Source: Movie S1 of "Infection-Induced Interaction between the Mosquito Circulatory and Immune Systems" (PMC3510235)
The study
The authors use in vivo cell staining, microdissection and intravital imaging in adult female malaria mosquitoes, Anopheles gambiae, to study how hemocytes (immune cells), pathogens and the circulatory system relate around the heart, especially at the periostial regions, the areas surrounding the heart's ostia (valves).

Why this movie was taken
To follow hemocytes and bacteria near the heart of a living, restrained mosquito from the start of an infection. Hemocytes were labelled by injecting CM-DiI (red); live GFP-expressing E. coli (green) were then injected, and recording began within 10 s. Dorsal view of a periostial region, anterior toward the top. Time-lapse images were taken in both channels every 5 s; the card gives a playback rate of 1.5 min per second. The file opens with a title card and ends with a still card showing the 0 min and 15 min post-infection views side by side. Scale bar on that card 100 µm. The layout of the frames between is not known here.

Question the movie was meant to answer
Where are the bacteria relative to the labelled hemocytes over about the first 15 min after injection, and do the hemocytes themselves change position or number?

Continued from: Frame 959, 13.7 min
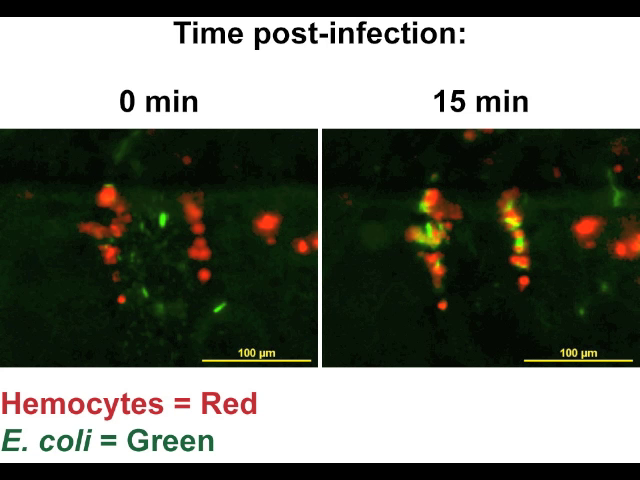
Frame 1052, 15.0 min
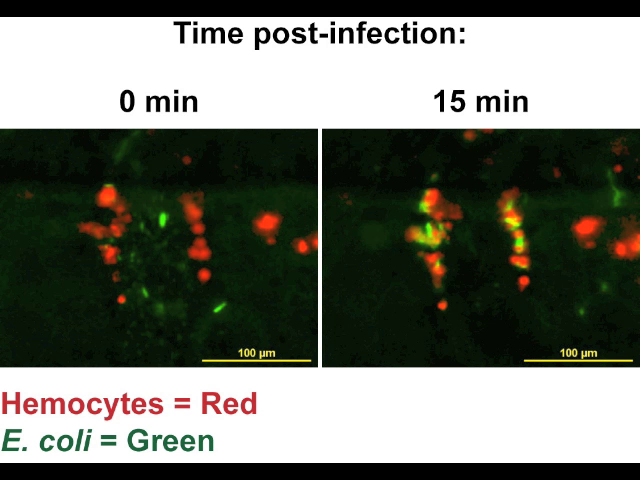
The mosquito's immune response does not advance here: the same 0 and 15 min comparison is simply held on screen, so unchanged GFP is not evidence that capture has reached a plateau.

Overall, the movie supports rapid, local capture by hemocytes already settled beside the ostia. GFP was lasting on both rows before any labelled cell joined them, and at 15 min it still lies mainly on or between the original cells, so this early concentration of bacteria needs no recruitment. Two labelled cells nevertheless appear to have joined the rows, one on each side, in the second half of the recording; in other work, periostial hemocytes about double within the first hour of infection (PMC9449813). Unlabelled arrivals would be missed. Heart-driven flow probably supplies the bacteria and adhesion retains them; engulfment and killing are not resolved.

The clearer midline is not an accident of the two moments shown. Across the live images the GFP between the rows, above background, fell by about four fifths, mostly in the first half. Fewer bacteria were therefore passing in view, though capture here, capture elsewhere and dispersal could all contribute.

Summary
The mosquito heart draws hemolymph through paired ostia, and hemocytes attached beside these inlets meet whatever flow delivers. The drawings (labels 2.8-8.9 min) show this layout. Labels include cards and are not infection times: the live images, labels 8.9-13.1, span 0 to 15 min of infection, so one label minute is about 3.5 min.

When live imaging began (label 8.9), CM-DiI-labelled hemocytes already flanked the heart, while most GFP-labelled *E. coli* were off the cells and many were moving. By labels 9.0-9.2, within about a minute, GFP persisted between first-row cells and on the second row's anterior cell. Some contacts were lost (9.3-10.1), but the first row's lateral cell gained lasting GFP by 10.3. Captures then extended posteriorly along both rows (10.3-12.6), and a 14 µm rod lodged in the first row by 13.1. Meanwhile one labelled cell probably joined the second row (just before 11.4) and another the first (by 12.6). At 15 min, GFP clustered along both rows, mainly on the original cells. Flow probably supplied the bacteria and adhesion retained them; engulfment and killing were not resolved.

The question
Bacteria began mostly off the labelled hemocytes, many between the two rows, and by 15 min were concentrated on or between cells of both rows. GFP between the rows fell by about four fifths above background, mostly in the first half, while GFP on the rows rose in steps. The movie answers this part clearly at the level of location.

The main hemocyte clusters stay in place, with small shifts probably caused by heartbeat. Number changes little: about one labelled cell is probably added to each row, both from positions just ahead of the rows, after much of the capture had begun. Overlapping cells, changing focus and possible unlabelled cells prevent an exact count. The title's "phagocytosis" is untested, because overlap does not prove engulfment.

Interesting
1. A cell that had stayed about 20 µm ahead of the second row leaves within one image step as that row's front gains a labelled body (about 8 min of infection); another shifts back onto the first row over several minutes (by about 13 min). This may be early local recruitment. I am fairly sure of the movements, less of lasting attachment. The paper's Movie S2 shows labelled cells accumulating beside ostia over 48 min; tracking nuclei in infected and sham-injected animals would test whether infection drives such early moves.

2. The large lateral hemocyte and the second row's rearmost cell stay almost GFP-free while neighbours collect bacteria. This could reflect local flow or different cell competence. The pattern is fairly certain in this one animal, the cause is not. Tracking inert beads, then testing uptake by the same cell types outside the body, would separate them.

3. Some GFP stays on or beside the rows for roughly one to one and a half minutes and then goes (second row's posterior cell, labels 9.3-9.6; just ahead of the first row, until 10.1). Early adhesion may be reversible, although focus or GFP quenching could mimic loss. Faster three-dimensional imaging with an acid-stable bacterial label would test it.

4. A branched GFP signal about 30 µm long stays far lateral from label 10.1 to the end. No labelled cell overlaps it, though a small labelled body lies near its anterior tip late on. It may be bacteria tethered to tissue or held by an unlabelled hemocyte. Dissection with nuclear, hemocyte and muscle stains could identify the attachment.

